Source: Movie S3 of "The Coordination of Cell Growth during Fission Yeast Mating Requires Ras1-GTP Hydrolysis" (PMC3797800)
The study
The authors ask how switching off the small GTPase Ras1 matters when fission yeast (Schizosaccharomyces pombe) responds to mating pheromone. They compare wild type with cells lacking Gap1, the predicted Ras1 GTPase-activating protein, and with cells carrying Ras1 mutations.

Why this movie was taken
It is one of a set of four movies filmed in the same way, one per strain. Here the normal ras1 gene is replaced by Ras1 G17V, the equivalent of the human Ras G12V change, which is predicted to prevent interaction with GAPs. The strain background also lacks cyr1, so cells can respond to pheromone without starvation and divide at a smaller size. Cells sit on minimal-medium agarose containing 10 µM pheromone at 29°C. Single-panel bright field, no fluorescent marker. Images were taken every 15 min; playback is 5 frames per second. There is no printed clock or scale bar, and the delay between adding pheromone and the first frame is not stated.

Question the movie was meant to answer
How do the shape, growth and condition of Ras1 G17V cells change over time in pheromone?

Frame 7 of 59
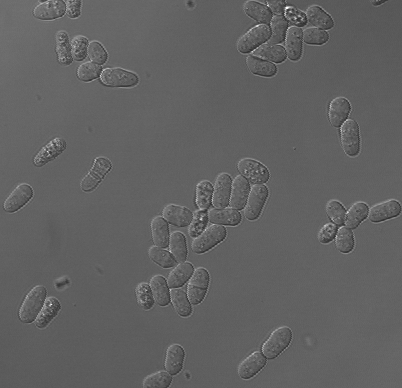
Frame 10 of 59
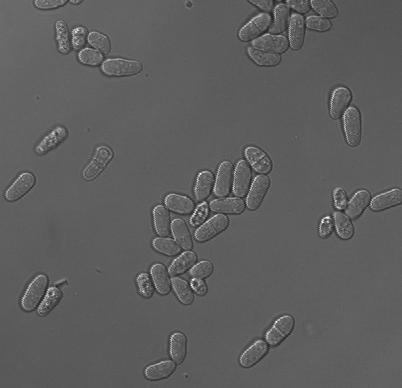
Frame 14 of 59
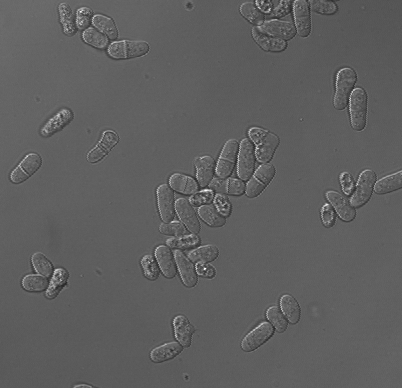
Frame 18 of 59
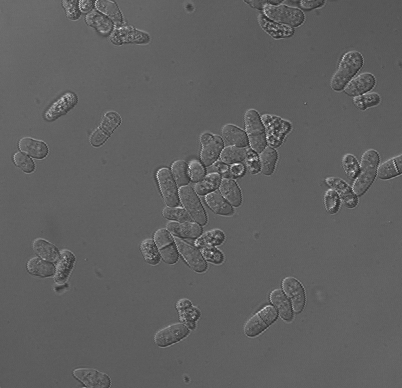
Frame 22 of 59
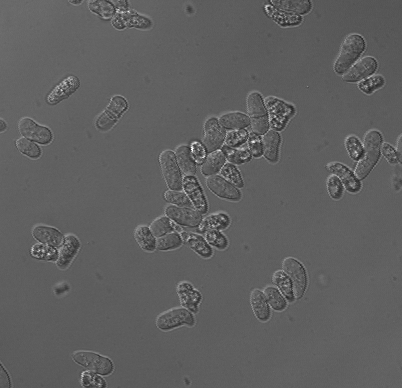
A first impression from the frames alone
One apparently continuous cell deflates at least three times, refills each time, keeps growing and is still full at the end. Following the close-ups, a rod that has just divided at frame 5 is granular and narrowed at 7 and smooth at 9. It is notched by 12, turns mottled at 19 and is smooth at 20. It becomes long and curved by 31, condenses around 38-41, refills by 44 and carries a long blunt neck at 51-59. The notes describe these episodes separately, but they seem to belong to one cell. If so, collapse is not a step toward death in this cell: it tolerates repeated loss of volume and resumes growth. Repeated leak and reseal is an inference.

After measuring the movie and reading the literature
A shrunken, grainy yeast cell can refill and grow
One fission yeast cell with a permanently active Ras1, exposed to mating pheromone, turned grainy five times, clearly shrinking in the last two, and each time became smooth again and went on growing, so a grainy cell in these films is not necessarily dead.

Two limits come first. No measurement here tests a membrane breach, and recovery was not counted across all cells. Area loss is secure in two of the target cell's five episodes.

Fission yeast that cannot switch Ras1 off form several tips in pheromone and mostly die; the paper marks granular, shrunken cells as lysed. The first reader proposed that one cell collapsed at least three times and survived.

The cell is genuinely one cell through the film. It turns grainy at frames 7, 13 and 19 and is largely smooth one frame later each time, although part stays granular after 19. Its outline dips by 8-12%, but a focus jump at frame 9 produces a dip almost as large without graininess, so early shrinkage is only suggestive. The late episode is two: area 1097 at frame 37, 854 at 39, 957 at 40, 781 at 41, 1051 at 44 and 1136 at 47. These are hand outlines and the cell rotates at 38, but the dips are two to three times the early ones, and the cell ends full and longer.

Three other cells recover at least once: two in this movie, of which one later dies, and one in Ras1 Q66L. Against a general rule, the target's own sister and the Q66L cell's sister never refill in the frames viewed, and many others stay granular. Wild type shows none in about four cells over all 40 frames. Mottling in gap1-deleted cells coincides with focus changes, so it is not counted.

One CRIB-GFP cell that looked like further support did not hold up. Its fluorescence gathers into bright bodies and disperses again without loss of outline area. It shows reversible internal rearrangement, which may also explain part of the graininess in the target.

So collapse did not commit these four cells to death at once; that part of the interpretation is supported. 'Leak and reseal' remains untested. A resealing breach and turgor loss without a breach are about equally likely, and internal rearrangement may explain the early episodes. Timing near separation and new projections is an impression, not a test.

The figures and text examined do not report recovery. Temporary deflation is already described for fission yeast with a defective Pkd2 channel. What is left as new is the setting and the repetition in one growing cell. The practical point is modest: a single still cannot separate dead cells from those between collapses. The paper's 85% death is not overturned. Impermeant dye with cytosolic GFP at one-minute intervals would decide the mechanism.

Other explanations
1) Small breach that reseals, about 0.4. For: cells die by lysis in this strain; debris beside one surviving gap1-deleted cell. Against/untested: no leak seen in the target, no dye or membrane marker.
2) Turgor or solute loss without a breach, about 0.4. For: rapid recovery; precedent in a channel mutant. Untested.
3) Internal rearrangement (vacuoles, condensed cytoplasm) with little volume loss, about 0.15; strongest for the three early episodes. For: early area dips are near noise; a large vacuole appears in the neck at 41; the S7 cell forms bright GFP bodies for about 15 frames (56-71) and reverses with no area loss. Against: 22 and 29% late dips.
4) Focus, tilt or identity swap as the whole explanation, about 0.05. Focus and tilt do affect areas at 9, 37-39 and perhaps 41; texture reversals at 7, 13 and 19 occur without contrast jumps.
5) External drying or osmotic shock, low: cells are not synchronous.

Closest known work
PMC11277609 (opened, keyword passages), nearest: pkd2-81KD cultures contain a small fraction of 'deflated' cells 'which shrank temporarily even in the rich YE medium'. Same: temporary shrinkage and recovery in fission yeast. Differs: channel mutant, vegetative growth. Left as new: the setting (unchecked Ras1 in pheromone) and five successive episodes in one cell that keeps growing.
PMC3797800 (opened): same movies; lysis and death only in passages read.
PMC13108886 (opened, keyword passages): ras1.G17V signalling in mating; no recovery from collapse found.
PMC3892166 (abstract): wall-defective fission yeast survive repeated protrusions; not deflation.
PMC13564130 (abstract): imposed wall/membrane wounds in budding yeast; different cause.

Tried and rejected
Came out against me: S7 was first taken as deflation with GFP kept. Measured, GFP gathers into bright bodies at about 56-71 and disperses by 72-73, but thresholded area does not fall (3882 at 54, 4195 at 60, 4187 at 70, 4197 at 80), while box-summed GFP rises and falls (129, 154, 182, 135 thousand). The box touches a neighbour. It is neither deflation nor a leak test. S2 was first counted as a repeat and is withdrawn (focus). Failed methods: texture-spike detection found mostly edges; neck widths too noisy; automatic tracking merged or swapped cells (main 7 and 10; S4 12-15 and 18; wild type from 7), so there is no full wild-type area trace. Not run: neighbour-area null for the early dips, blinded outlines, cell-by-cell recovery count.

